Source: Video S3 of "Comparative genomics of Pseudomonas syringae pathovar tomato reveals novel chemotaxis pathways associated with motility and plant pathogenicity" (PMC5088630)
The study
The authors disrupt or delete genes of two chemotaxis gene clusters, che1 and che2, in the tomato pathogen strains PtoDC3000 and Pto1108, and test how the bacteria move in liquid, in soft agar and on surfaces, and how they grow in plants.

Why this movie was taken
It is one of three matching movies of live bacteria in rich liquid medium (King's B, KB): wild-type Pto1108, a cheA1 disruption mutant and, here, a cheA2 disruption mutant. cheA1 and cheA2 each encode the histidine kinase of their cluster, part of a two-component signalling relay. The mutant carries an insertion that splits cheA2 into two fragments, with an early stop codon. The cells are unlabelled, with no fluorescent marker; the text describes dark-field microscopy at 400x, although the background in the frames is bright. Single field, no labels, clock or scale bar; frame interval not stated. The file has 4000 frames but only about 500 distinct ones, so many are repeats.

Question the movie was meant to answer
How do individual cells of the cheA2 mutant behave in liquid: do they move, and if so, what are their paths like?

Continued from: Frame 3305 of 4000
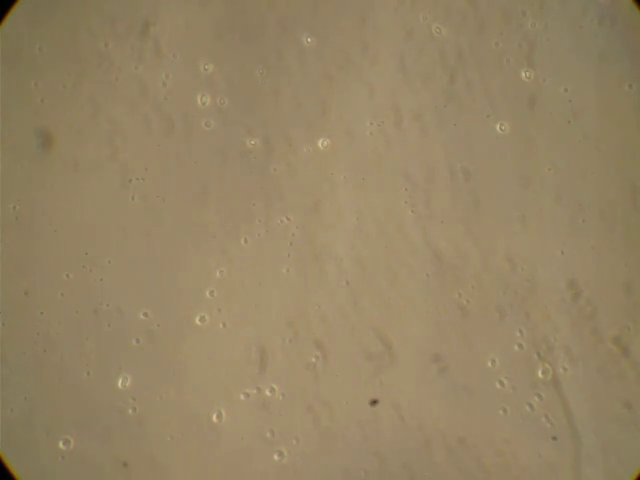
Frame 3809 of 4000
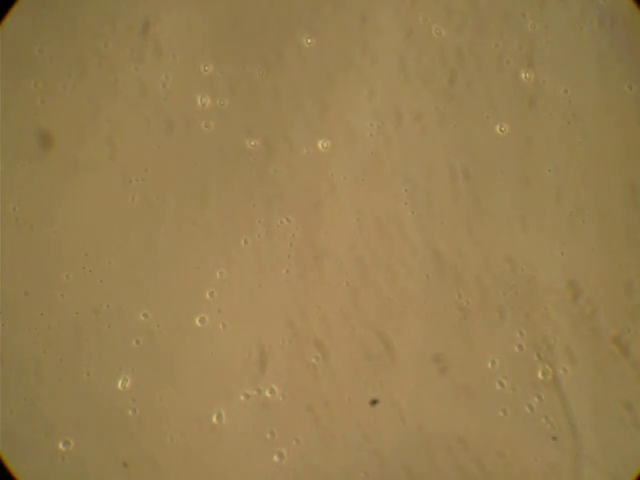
Mutant cells still swim, although fewer can be followed than before. Over at the dim edge one small rod comes into view, moves steadily upward and then curves away, two to three body lengths in all, with its long axis turning to match its path. One or two others cross open medium nearby. The nearby fixed bodies do not share these moves, so they are the cells' own and fit motors still working without intact CheA2. The lower number could mean fewer cells in focus, weaker contrast in the new light or more cells stuck; nothing here separates these.

The ringed bodies, the row of tiny specks and the angular group keep their spacing. Midway, the whole population shifts very slightly and softens, tiny specks along with ringed bodies, then returns close to its old position, while the dark particle stays put. That fits a nudge of the slide or focus carrying everything on one surface. Attached cells or debris remains the best reading for these bodies.

Some faint specks are lost, including the one just above the small body beneath the bright ringed cell on the dim side. It could be a cell that detached, but many fixed specks soften as the light and tone change, and no departure is visible. The followed cell curves and does not reverse, too little to read steering.

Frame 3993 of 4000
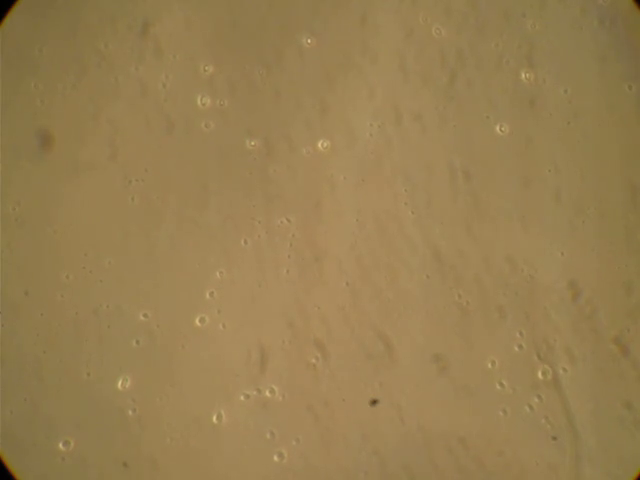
The mutant population ends as it has been, with small cells swimming among bodies held at the glass. On the well-lit side, a slender cell moves away from a large ringed body toward the next smaller one, about three and a half body lengths along a nearly straight line, stretched along its path, and disappears beside it. Late in the interval another travels along near the lower tiny bodies of the curved row. Both advance while their neighbours stay still, so propulsion survives the split in cheA2 to the end.

The ringed bodies, the row of tiny specks and the short string above the dark particle keep their places, again favouring attached cells or debris over free cells with dead motors.

A faint, thin, bent trace shows late in the interval just above the curved smudge over the dark particle, and is gone by the next sample. It could be a fast cell smeared along its path, but it is about as weak as the video's own flicker.

What the movie leaves open is steering. Followed cells mostly curve gradually and clear reversals are rare, but short paths and swimming close to glass could give the same look, so altered turning without CheA2 is plausible here and not proven.

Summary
*Pseudomonas syringae* swims by rotating polar flagella. In well-studied bacteria, CheA passes phosphate to CheY, which changes motor rotation, so CheA steers but does not power swimming. Here cheA2 is split and cheA1 is intact.

Two populations share the field. Ringed bodies and many tiny specks are held at the glass: they keep their spacing whenever the slide rests and move together when it is moved (316–500, 1478–1513, 2031–2066, 2465–2500). At 417 they vanish because the slide moves too fast, and they return within a few frames in a different field.

Among them, small slender cells move on their own. In still stretches of the movie, 96 paths longer than about two body lengths could be followed for ten or more sampled images, and 73 hold direction far longer than Brownian motion would. Only about 3% of simulated Brownian paths are that persistent, and shuffling the image order left 4. Headings are spread evenly, so flow is not the cause. Working flagellar motors are the simplest explanation.

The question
Partly answered. cheA2-mutant cells do move. Most advance about a fifth of a body length per image along gently curved paths, some looping (974–1170, 2164–2409, 2598–2794); one cell is about nine times faster and runs smoothly without reversing (204–260). Turns sharper than 130 degrees appear in only 3 of the 73 persistent paths.

Whether this differs from wild type is not settled. The same tracking finds many persistent paths in the wild-type and cheA1-mutant movies too. Among all followed paths, sharp turns are commoner there (about 20–29% against 7–10% here), but those movies are more crowded, so some are tracking errors; among persistent paths alone the difference shrinks or disappears. Frame interval and scale are unknown, and the tracking favours smooth paths. Rarer reversals are therefore a hint. In related strain DC3000, deleting cheA2 abolishes spreading in soft agar (PMC11253619); since cells here still move in liquid, a steering defect could explain such a loss, but that is inference across strains and assays.

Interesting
1. Cells move at very different speeds (204–260 against most others, including one slipping slowly past a fixed speck, 3067–3284). Slow cells may be dragging on glass or have weaker motors. The spread is clear; its cause is not. Test: film labelled cells at known frame rate in mid-depth and at the surface, in wild type, both mutants and a complemented strain.

2. Many paths curve or loop. *P. aeruginosa* paths also become more circular near glass (PMC5155295), so the curves may be hydrodynamic; loss of CheA2 signalling could add to them by lengthening runs. I am confident of the curves, not of CheA2's part. Test: compare path curvature and reversals far from and near glass, and tether sheared cells to measure motor switching directly.

3. The held bodies range from large rings to tiny dots, some in curved rows (2510–3993), and none of those checked rotates. They could be droplets, residue or cells stuck along their sides; the moving rods are the likelier bacteria. Test: stain for DNA and membrane, with sterile medium as control.

